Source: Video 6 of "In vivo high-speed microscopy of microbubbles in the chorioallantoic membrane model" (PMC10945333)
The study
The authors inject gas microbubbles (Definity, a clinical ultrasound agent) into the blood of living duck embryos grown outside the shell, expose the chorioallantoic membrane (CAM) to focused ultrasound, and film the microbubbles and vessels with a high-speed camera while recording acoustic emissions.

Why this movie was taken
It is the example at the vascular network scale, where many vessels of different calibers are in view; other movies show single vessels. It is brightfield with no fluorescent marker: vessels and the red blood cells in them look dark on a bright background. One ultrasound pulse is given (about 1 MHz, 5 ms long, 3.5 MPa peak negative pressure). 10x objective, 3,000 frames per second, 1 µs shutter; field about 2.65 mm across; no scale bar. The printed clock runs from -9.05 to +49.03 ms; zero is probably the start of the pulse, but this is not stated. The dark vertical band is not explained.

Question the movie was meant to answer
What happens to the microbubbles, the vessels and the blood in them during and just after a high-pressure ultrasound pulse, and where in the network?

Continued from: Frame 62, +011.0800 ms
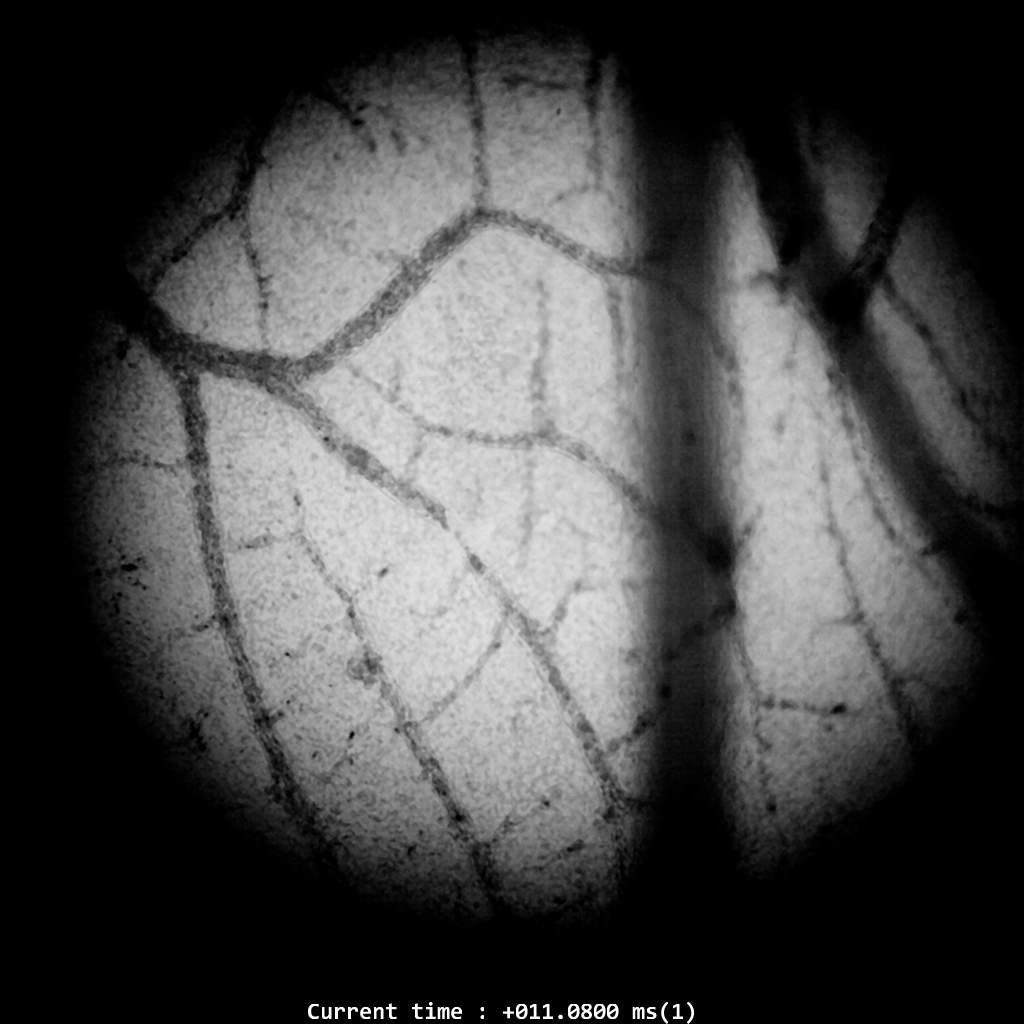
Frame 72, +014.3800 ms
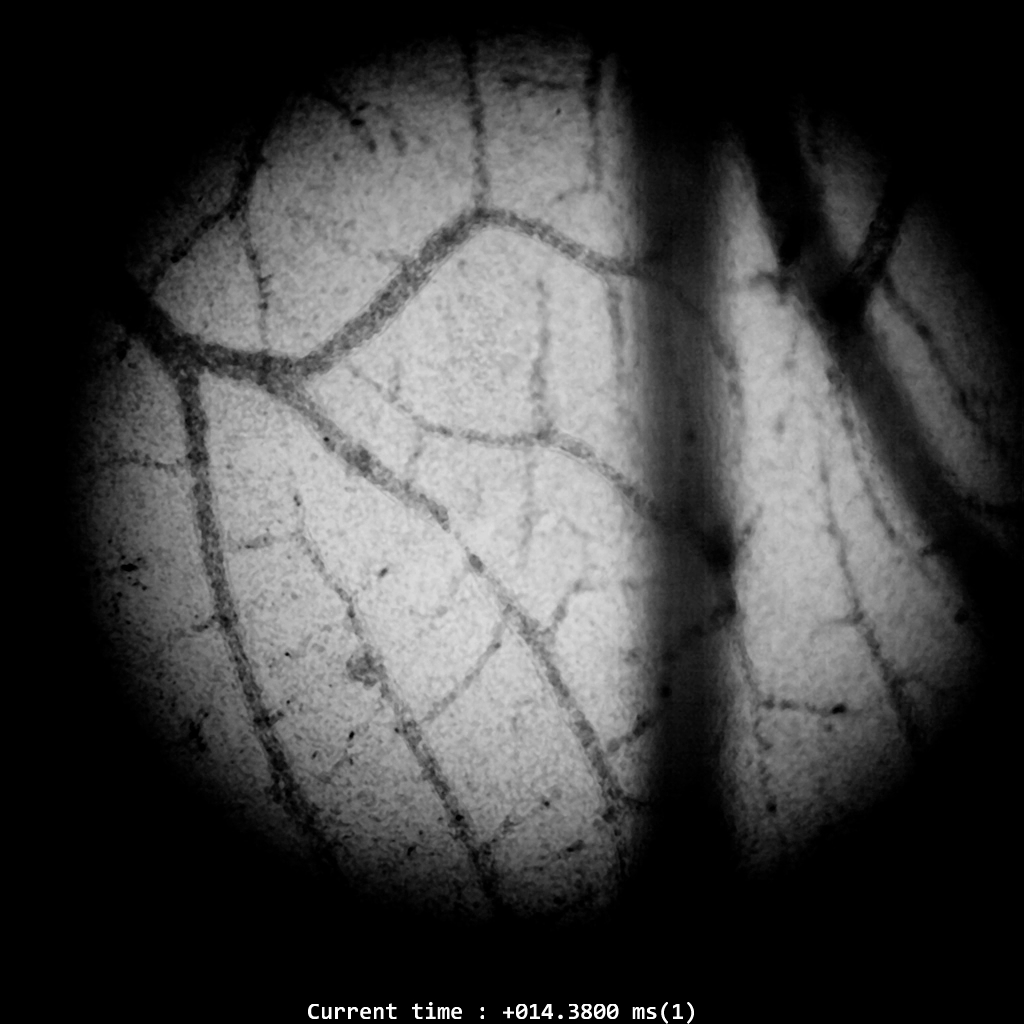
The injured branch keeps refilling while both dark pools grow. The front of its fork-side column advances about 15 µm, so the pale gap shrinks to a little over 100 µm. Cells enter from the fork at about 8 to 9 mm/s but move only about 6 mm/s beyond the clump, which now spreads almost 100 µm across the branch with lumpy edges. The difference must be stored in the branch or lost through its wall.

The cluster beside the twig grows to about 115 µm across, and cells still reach it from below at about 13 mm/s. Its sharpness changes slightly from frame to frame, as a small focus shift would do, but tissue nearby shows no matching darkening, so the growth is not a focus effect. Its uneven, lobed outline argues against one free gas pocket, which surface tension should round up in well under a millisecond. A crowd of displaced red cells fits better.

The trunk's other branch, meanwhile, slows toward its speed before the pulse. Part of the first surge was probably elastic recoil, which fades, while the flow into the leaks continues.

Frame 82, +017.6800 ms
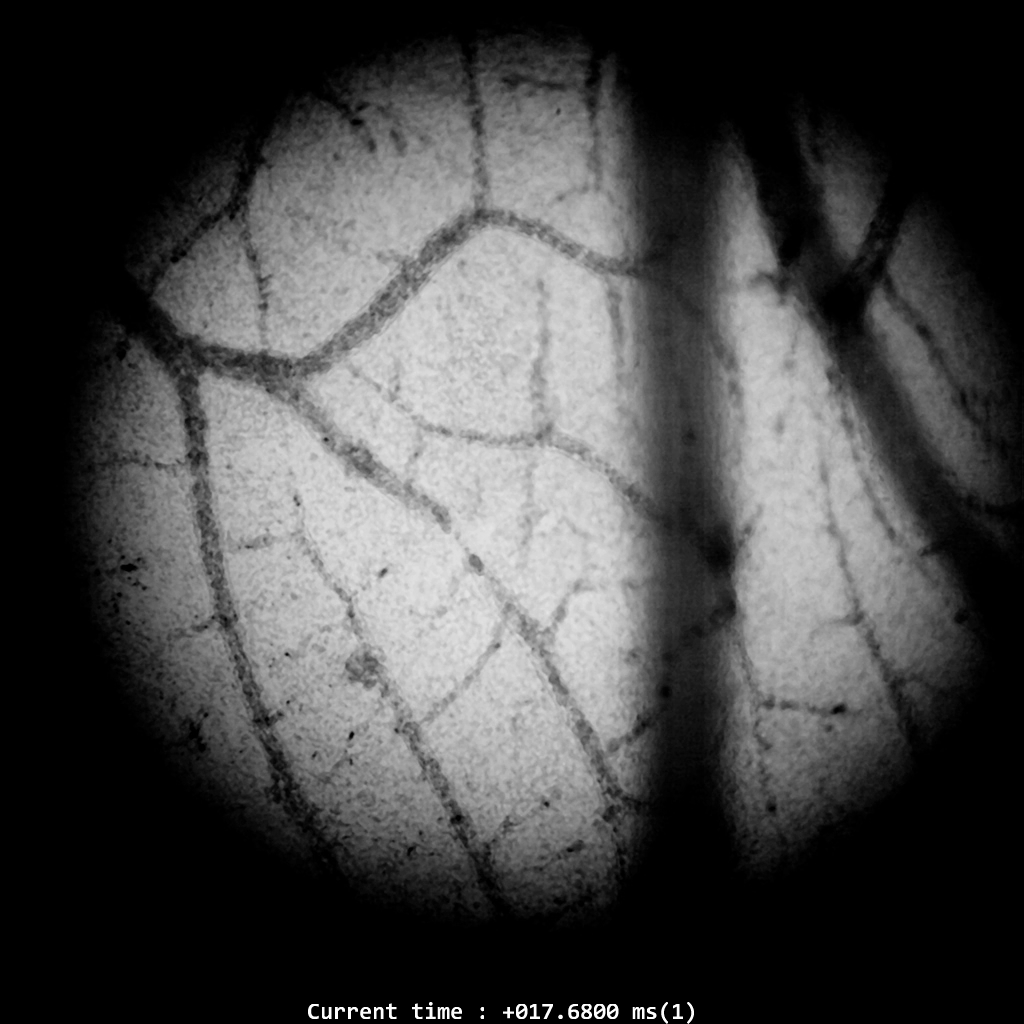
Blood continues to leave the damaged vessels. The cluster beside the twig has roughly doubled its darkened area since the pulse probably ended, and cells still stream toward it at about 13 mm/s with no sign of slowing. On the injured branch, cells leave the fork at about 9 mm/s and reach the clump faster than they leave it. The clump passes 100 µm across the branch, and the gap beyond it narrows to about 100 µm.

About 13 ms after the probable end of the pulse, this is still mechanics and not a response by living cells. In other vessels, smooth muscle takes a good fraction of a second or more to constrict, and thrombocytes, the bird counterpart of platelets, need seconds to build a plug. Nothing that quick would stop the loss.

The injuries remain local: the trunk, its other branches and the vessels beyond the dark band keep continuous columns. The flow disturbance is wider, because the trunk still runs backward toward the fork at about 4 mm/s. Damage probably depended on where bubbles gathered, not on vessel size alone.

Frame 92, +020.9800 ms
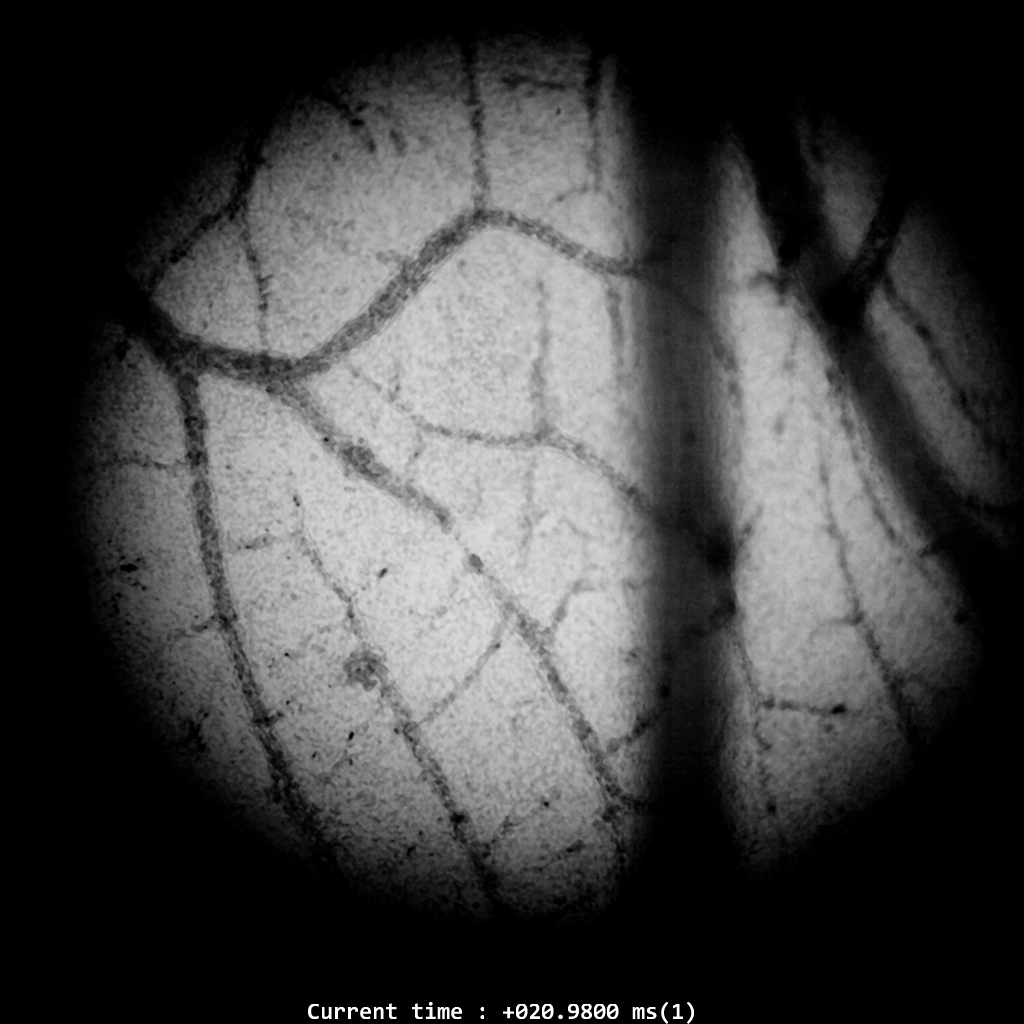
The leaks keep growing, and the break in the injured branch becomes cleaner. The thin strand of cells that crossed the gap has faded, and a rounded red-cell cap now faces the advancing column across about 95 µm. Cells beyond the gap creep back toward it at about 1.5 mm/s, which may be packing that cap.

The cluster beside the twig reaches about 135 by 120 µm, fed from below at an unchanged 13 mm/s. The swelling on the injured branch is about 105 µm across, with lobes outside the old vessel outline, so some of its cells have probably passed through the wall.

Blood is being rerouted toward these sites. The trunk still runs toward the fork, opposite to its drainage before the pulse, at about 4 mm/s, and the injured branch takes about 9 mm/s from it. The trunk's other branch, which drained to the fork before, still does so at about 0.8 mm/s. A faint haze may be starting at the junction on the beaded vessel, where inflow has exceeded visible outflow, but it is barely above the background.

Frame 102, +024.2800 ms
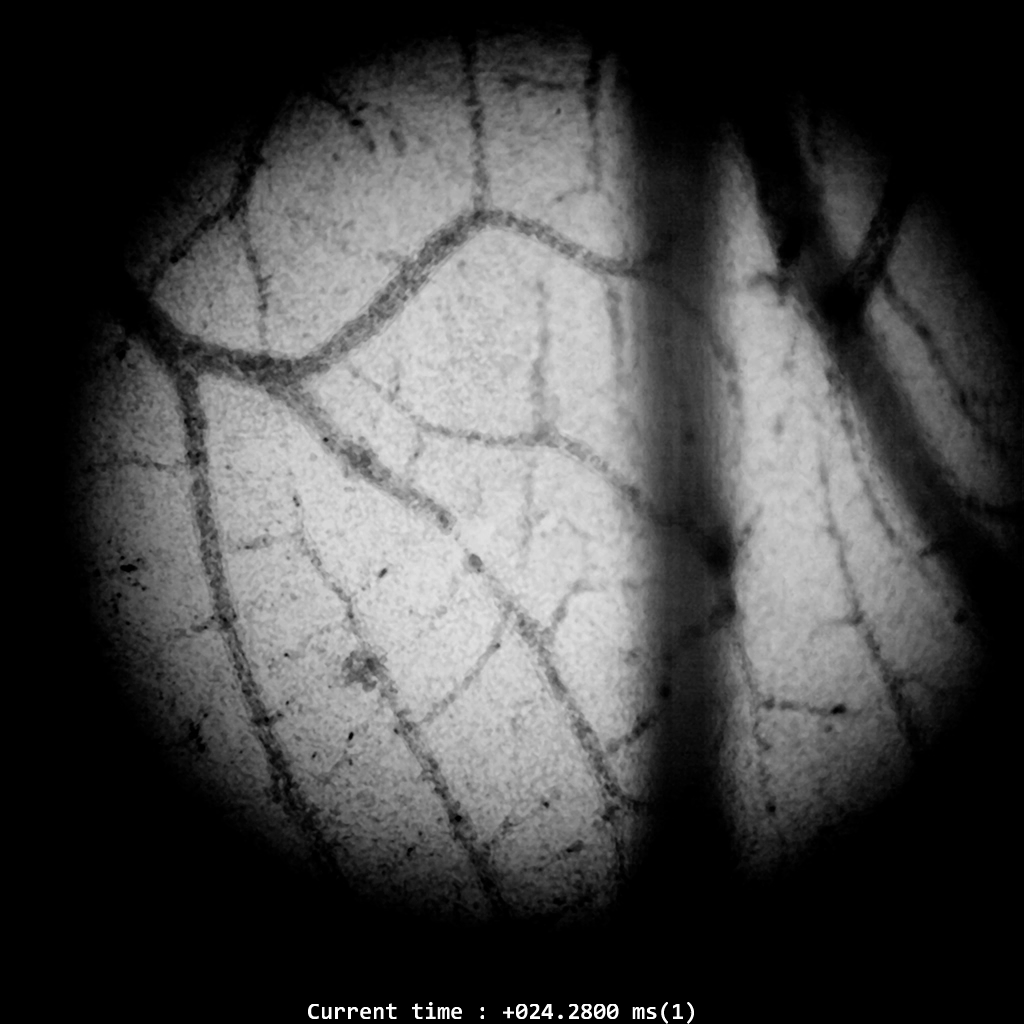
The injured branch is filling more slowly, while blood still collects outside the vessels. The column's blunt front advances only about 5 µm, leaving a clear break of about 90 µm, and cells near it move at less than 4 mm/s although about 8 mm/s enter from the fork. The rest add to the swelling, about 110 µm across, or pack the column. The cluster beside the twig grows to about 140 by 120 µm. A haze is now just visible at the beaded vessel's junction, with a tiny dark spot beside a faint twig below it.

The pale break itself narrows what may lie inside it. A large gas pocket should look dark, at least along its edges, because gas bends light strongly away from the lens, so the clearest part of the gap is probably not held open by one. Either clear plasma fills the lumen, or the thin wall has collapsed or parted there. Plasma and endothelium are both nearly transparent without stain, so these frames cannot tell an open, cell-free vessel from a pinched or torn one.

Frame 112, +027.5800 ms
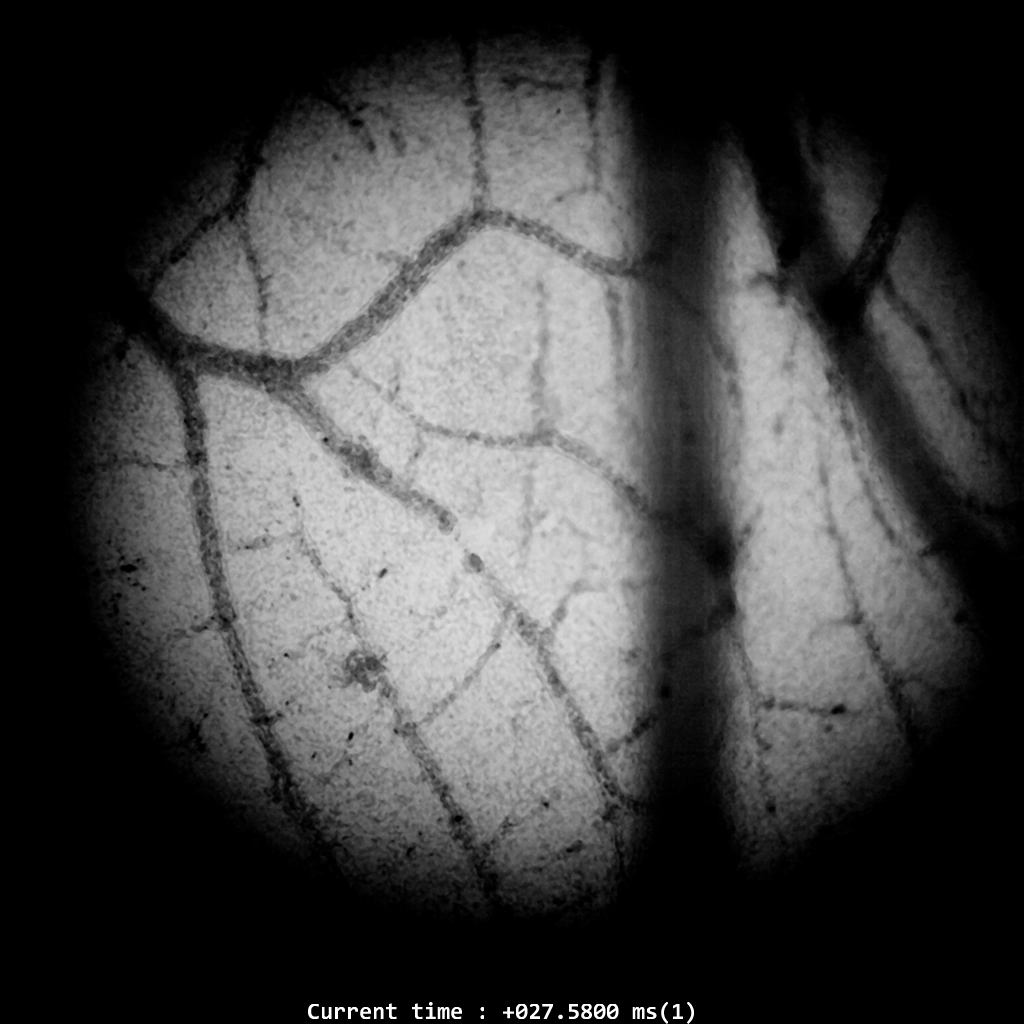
Red cells are spreading outward from the twig. The cluster has grown to about 155 by 120 µm, and a loose fringe of grains now extends from it into the stroma on the side away from the injured branch. Cells still arrive from below at about 12 to 13 mm/s, so the twig keeps feeding it. The supply does not fade as the recoil of the trunk's other branch does, which suggests that blood pressure, and not stored elastic energy, is driving the loss.

The injured branch behaves differently. About 7 mm/s still enters from the fork, but only about 3 mm/s passes the swelling, and the blunt front gains only a few micrometres, leaving a break of about 85 µm. The swelling is about 115 µm across. Cells are therefore leaving or packing there faster than they reach the break.

Dissolving gas should shrink steadily, so a pool that grows, supplied by moving red cells, is most simply a leak. Small changes in sharpness from frame to frame are still focus shifts of the thin membrane.

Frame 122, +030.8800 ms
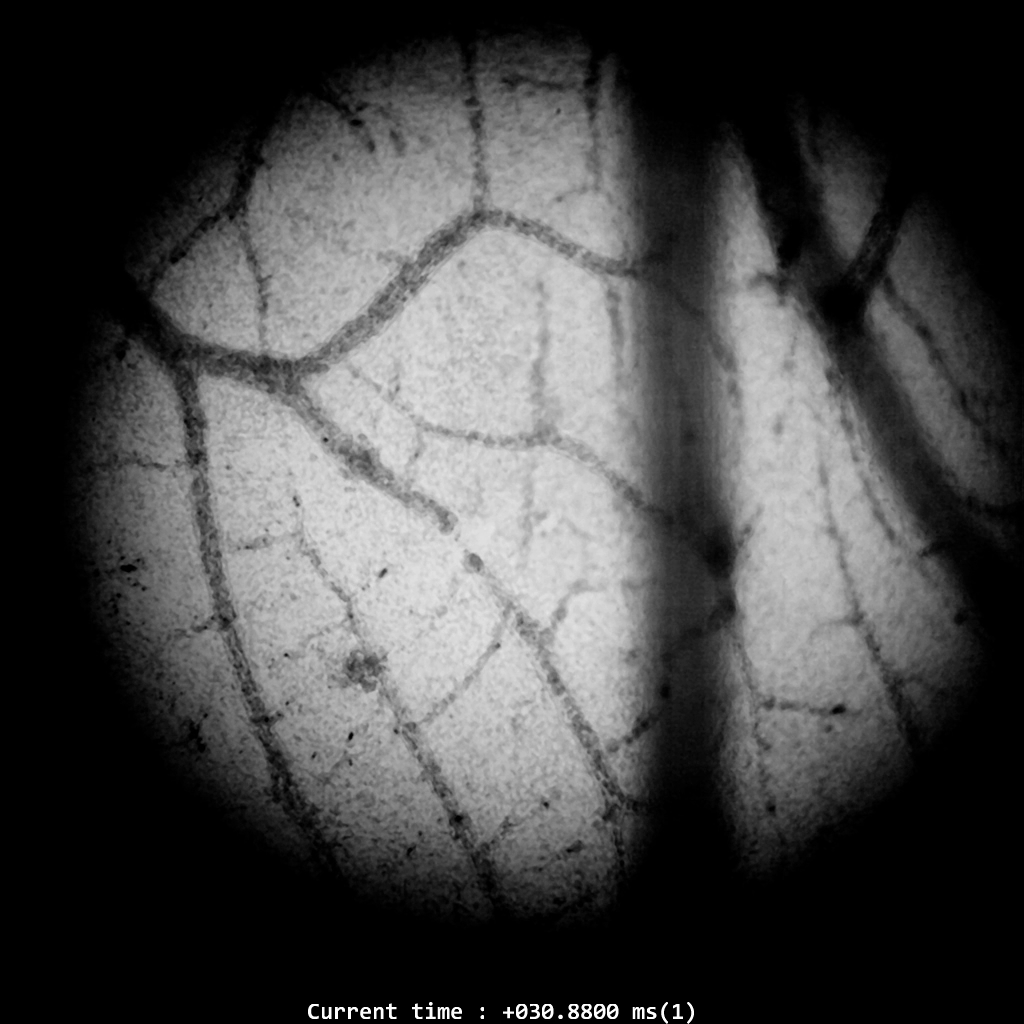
The pools beside the twig and on the injured branch keep enlarging, and the reversed flow that feeds them persists. The cluster's main body, with the fringe joined to it, now spans about 185 by 130 µm. Cells still enter the injured branch from the fork at about 6 to 7 mm/s, while near the blunt front they move at only about 2 mm/s, and the break narrows slightly to about 83 µm. The haze at the beaded vessel's junction is clearer, and cells still stream toward it along that vessel at about 7 mm/s.

Direction matters here. Before the pulse this branch drained toward the fork, as a venule should, so the fork side was downstream of the injury. It has become the supply side. In a venule the trunk downstream is connected to the rest of the venous system, so once a hole lowers pressure in the branch, blood can run back from there as well as forward from the capillaries. The far side shows the forward part: its cells keep moving toward the break at about 1 mm/s.

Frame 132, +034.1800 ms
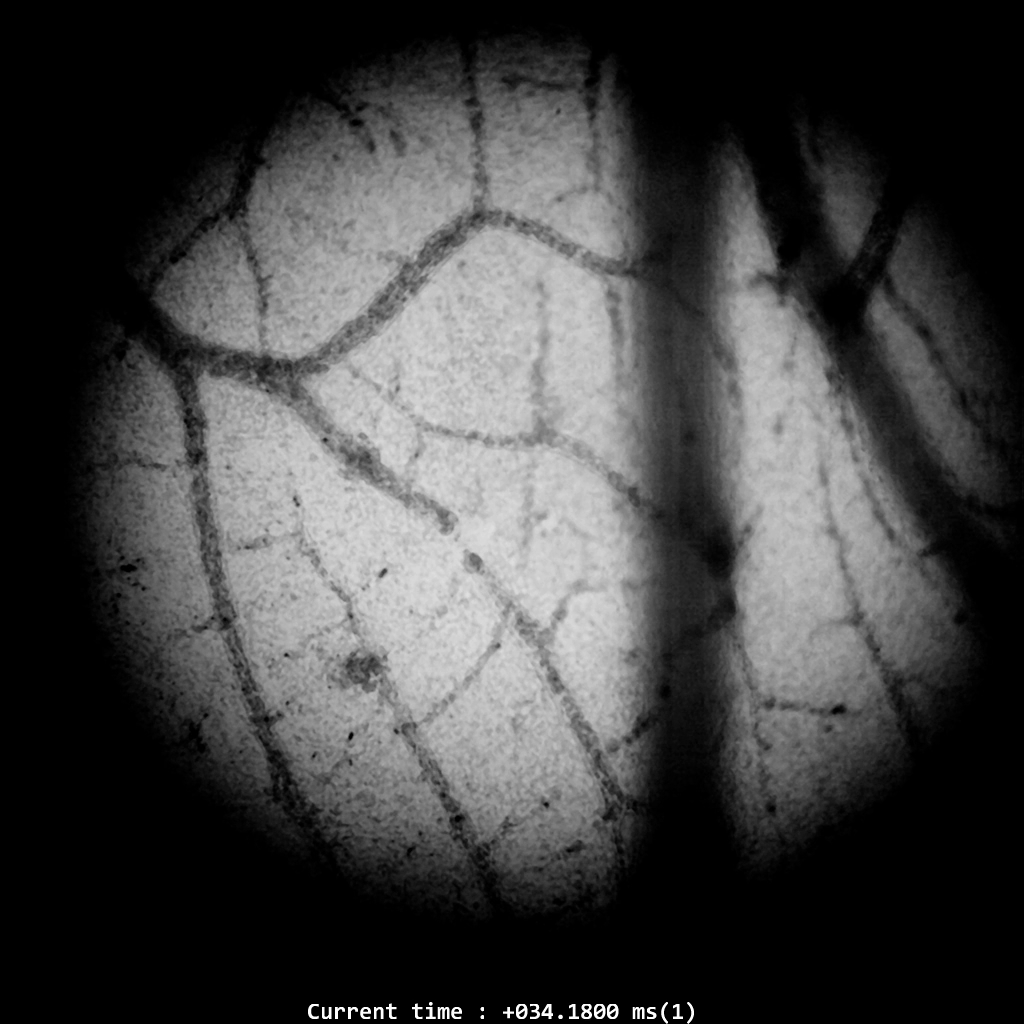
The injured branch has almost stopped advancing but has not stopped taking in blood. Its blunt front gains no more than about 3 µm, leaving a break of about 80 µm, yet cells still leave the fork at about 6.5 mm/s and pass the swelling at about 2 mm/s. The column between the swelling and the break looks darker and broader than just after the pulse, so cells are packing there, while the swelling, about 120 µm across, probably takes the rest. A closed or pinched end would explain a front that halts while cells pile up behind it.

The cluster beside the twig also grows, to about 190 by 140 µm with its fringe, still supplied from below at about 12 to 13 mm/s.

The heart has had little chance to alter this. At an assumed 200 to 250 beats per minute, the time since clock zero is only about one-seventh of a beat, so the steady supply to the twig could still change when pressure next rises or falls.

